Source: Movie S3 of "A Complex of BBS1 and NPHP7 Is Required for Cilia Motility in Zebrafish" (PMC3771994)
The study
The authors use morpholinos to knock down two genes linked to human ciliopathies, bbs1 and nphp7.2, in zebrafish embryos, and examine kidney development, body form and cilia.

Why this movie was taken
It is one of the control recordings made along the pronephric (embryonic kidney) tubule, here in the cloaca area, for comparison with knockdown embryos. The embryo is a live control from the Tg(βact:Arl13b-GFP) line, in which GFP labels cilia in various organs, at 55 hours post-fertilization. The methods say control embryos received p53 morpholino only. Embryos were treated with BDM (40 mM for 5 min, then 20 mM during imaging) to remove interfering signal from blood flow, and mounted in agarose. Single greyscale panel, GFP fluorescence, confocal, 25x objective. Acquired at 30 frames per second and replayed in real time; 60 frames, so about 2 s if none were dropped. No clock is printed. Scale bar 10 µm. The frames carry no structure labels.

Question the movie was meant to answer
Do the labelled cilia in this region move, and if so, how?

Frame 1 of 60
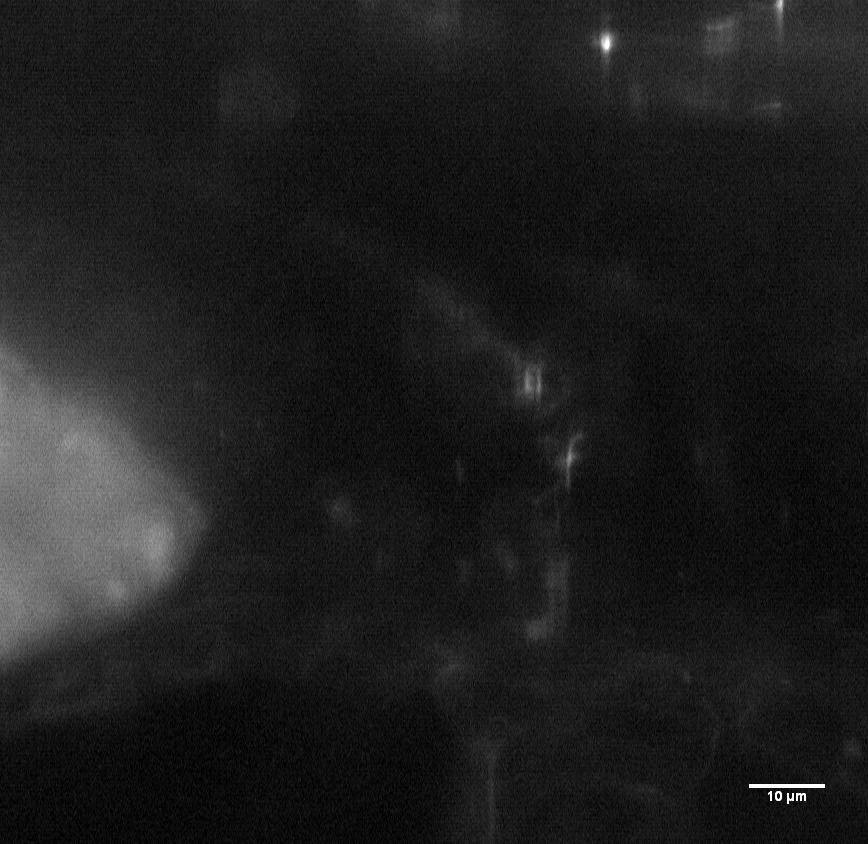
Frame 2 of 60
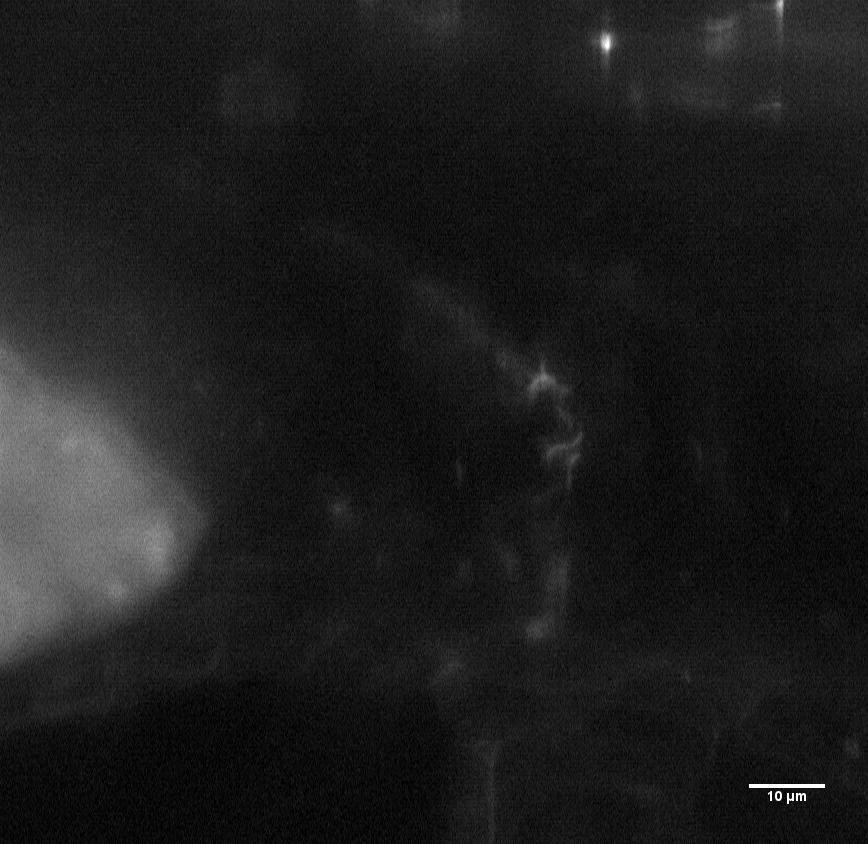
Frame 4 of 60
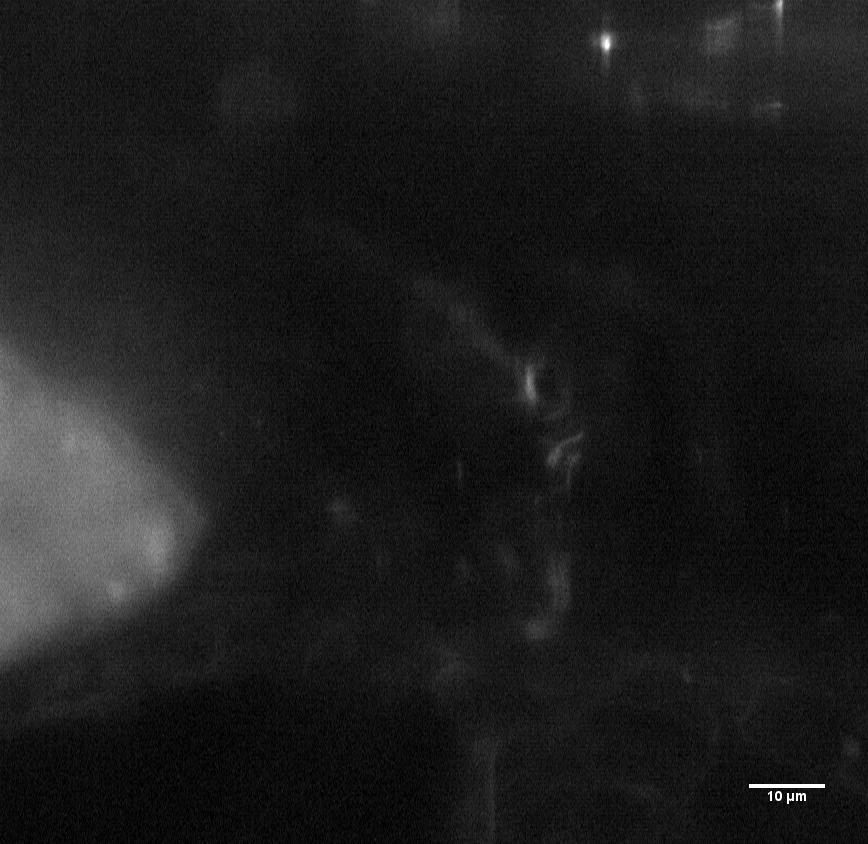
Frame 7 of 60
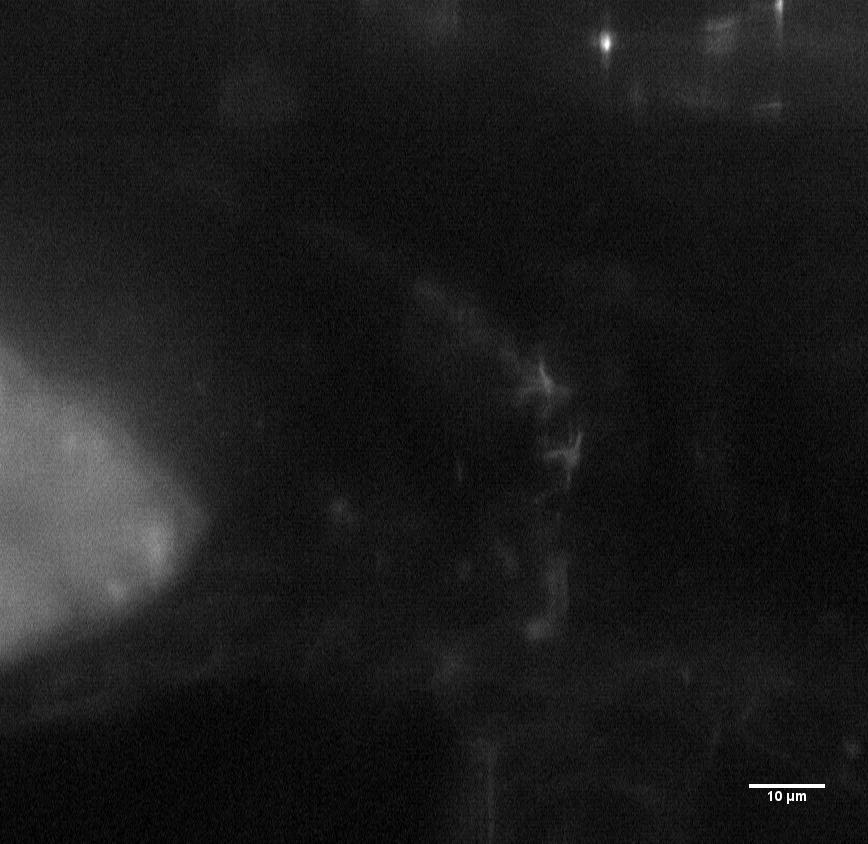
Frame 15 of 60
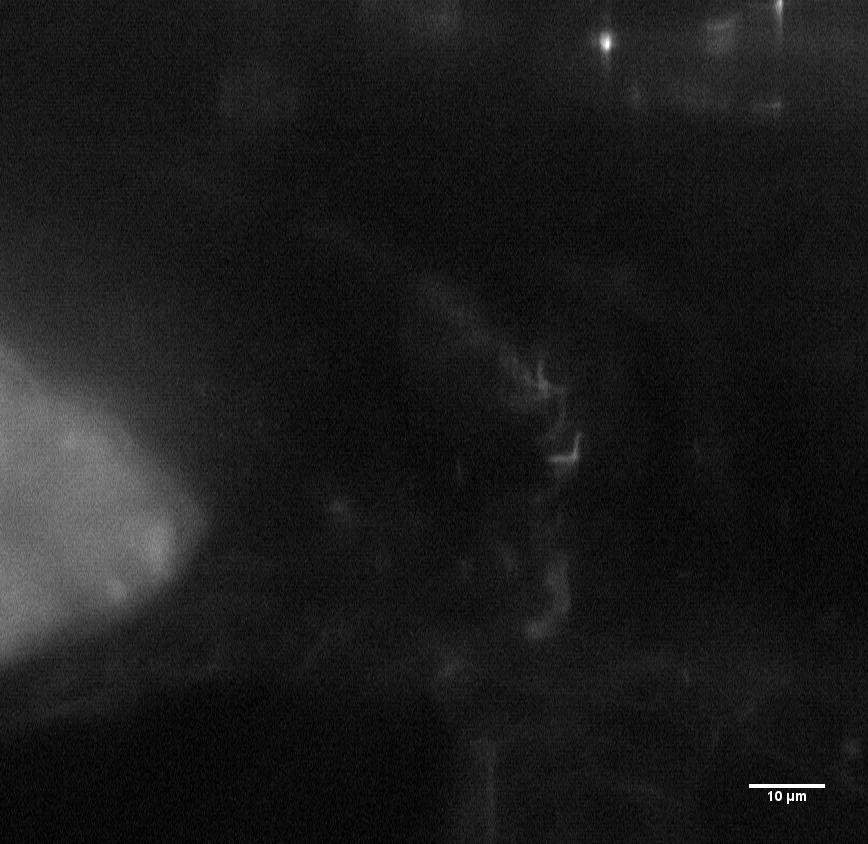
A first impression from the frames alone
Slow bowing of the most distal labelled strands while upstream cilia change shape every frame. Seen: the strands bow sideways by up to about 0.5 µm each way. Each bow lasts several frames (roughly 13-21, 34-38, 48-54), and the hooked end and surrounding tissue stay still. Cilia 15-20 µm upstream take new shapes every 33 ms. Known: BDM suppresses contraction, and other work finds cilia tufts in the distal duct but not at the cloaca. Inference: the strands could be a compliant lumen lining or immotile cilia deflected by pulses of cilia-driven fluid, which would make them a natural flow sensor at the outlet. They could also be slowly bending cilia, a beat near 30 Hz aliased to look slow, or a residual heart pulse.

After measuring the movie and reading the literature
Last strands before the kidney outlet bow intermittently
In one control zebrafish embryo (1 of 1 movie of its kind with clear strands), the last glowing strands before the kidney outlet bend sideways by about half a micrometre and stay bent for several frames while nearby cilia change shape every frame, but at 30 frames per second the movie cannot show whether this is slow bending, a fast beat that looks slow, or passive pushing by fluid.

What is missing comes first: the tests that would decide the cause (faster imaging, axoneme label, a motility mutant, flow tracking) cannot be run on this material, and the motion did not recur in the one other control cloaca movie opened (S15). The finding is one strand pair in one embryo over two seconds.

Within that limit the motion is real. At the end of the embryonic kidney duct, beyond the last vigorously beating cilia, faint parallel strands end in a hook. Their middle moves sideways with SD 0.27 µm and up to 0.5-0.6 µm each way, while two spots, a rod and nearby tissue show only 0.05-0.06 µm. A frozen copy with the movie's noise gives about one seventh of the motion. Bent states last several frames, whereas upstream cilia show no such persistence.

Two corrections apply. The strands hold slowly but switch fast: the largest shifts, up to 0.88 µm, take one 33 ms frame, and their upper end fluctuates without persistence. And the hook, although nearly still, follows the strands inversely (r = -0.56), as expected if it is a yielding end of the same structure or catches its light.

The simplest reading is a terminal cilium or bundle bending actively. Published staining places 9+2 cilia tufts in the distal duct but not in the cloaca. A beat near 30 Hz folded by sampling remains possible: S17's last cilium shows a clean apparent 10.5 Hz rhythm. Irregular intervals of 11, 19 and 12 frames, and no reproducible travelling bend, count against a regular beat.

Passive pushing by fluid is not excluded, but gains no support: none of three upstream regions predicts the bowing, a weak test. Dye does leave the outlet in control embryos, later at 96 hpf. A pulsing wall is unlikely because both strands move together (r = 0.97). A heart pulse is unlikely but not excluded: the 2 Hz peak has p = 0.06. The pairing may be one defocused line.

Across the five other movies, one (S22, a combined morphant) has a weaker likeness. Distal structures of S15, S17 and S9 are negative, and injected S3 motion was recovered in them. S6's outlet line is negative but tissue movement confounds that movie. Persistent motion also occurs elsewhere in S9, upstream and apparently outside the duct, so it is not peculiar to the outlet.

The paper, in the parts read, says only that control cilia beat regularly toward the cloaca; Figures 7, S7 and S9 do not show this motion. It is a small detail with several ordinary explanations.

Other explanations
1. Passive deflection of immotile cilia or soft tissue by cilia-driven fluid, about 28%. For: strands lie downstream of vigorous beating; dye leaves at the outlet in 22/22 control embryos, though at 96 hpf (Figure S7). Against: upstream cilia shape does not predict the bow (R2 0.12, 0.08, 0.02 against time-shifted means near 0.09-0.10, p >= 0.24). Weak test: upstream motion is undersampled and flow was not seen.
2. Lumen lining, about 7%. For: two parallel lines and a hook. Against: constant gap and joint movement (r = 0.97), so no dilation; tissue still.
3. Heart pulse or other tissue movement, about 10%. For: weak peak near 2 Hz, a plausible embryonic heart rate (established knowledge); hook trace correlates with the strands; in S6 non-duct marks move persistently, so tissue movement exists in this set. Against: BDM used; p = 0.06; intervals 11, 19, 12 frames; spots, rod and tissue do not follow significantly, though one spot is borderline (r = -0.23, p = 0.07).
4. Noise, global drift or splicing: excluded.
5. Optical doubling: 'paired' may be one defocused line. Other static marks show close double lines, but whole-image autocorrelation has no x peak at that spacing. Unresolved; it would not create the motion.

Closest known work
Nearest: PMC1781496 (opened in passages): cilia tufts in the distal duct but not the cloaca at 48 hpf; tufted and single cilia are 9+2, along the lumen, 'suggesting that they are motile'. Same place and kind of structure. Left as new: only that one terminal pair holds bent states for several frames at 30 frames/s.
PMC3771994 (source, opened): regular beating in controls, reduced or abnormal in morphants; no terminal structure described.
PMC5608511 (opened in passages): some Kupffer's vesicle cilia are immotile although they have dynein arms; different organ.
PMC7112233 (opened in passages): high-speed video of pronephric multicilia with a rhythmic sinusoidal wave at 5 dpf; different segment.
PMC3399848 (opened in passages): luminal flow drives pronephric cell migration; no sensor at the outlet.
PMC10387350 (opened, no match), PMC6008050 and PMC10582032 (opened in passages): nothing on outlet motion in what was read.

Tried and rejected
Upstream shape as predictor: no better than time-shifted data. Travelling bend: suggested by frames 13-18 but not reproducible. 2 Hz rhythm: p = 0.06. Duct dilation: rejected. Optical doubling by autocorrelation: inconclusive. Fully still hook: rejected, r = -0.56 with the strands. Injection check: S3's displacement put into distal structures of S15, S17 and S9 gave pattern lag-1 0.27-0.60, real values -0.06 to -0.01; sideways motion only. S6: its last duct cilia move persistently but non-duct marks do too (lag-1 0.36 and 0.52, correlation 0.43), so not counted. S22: its distal cilium does not follow static marks (r 0.11-0.13), so tissue movement does not explain that weaker case.

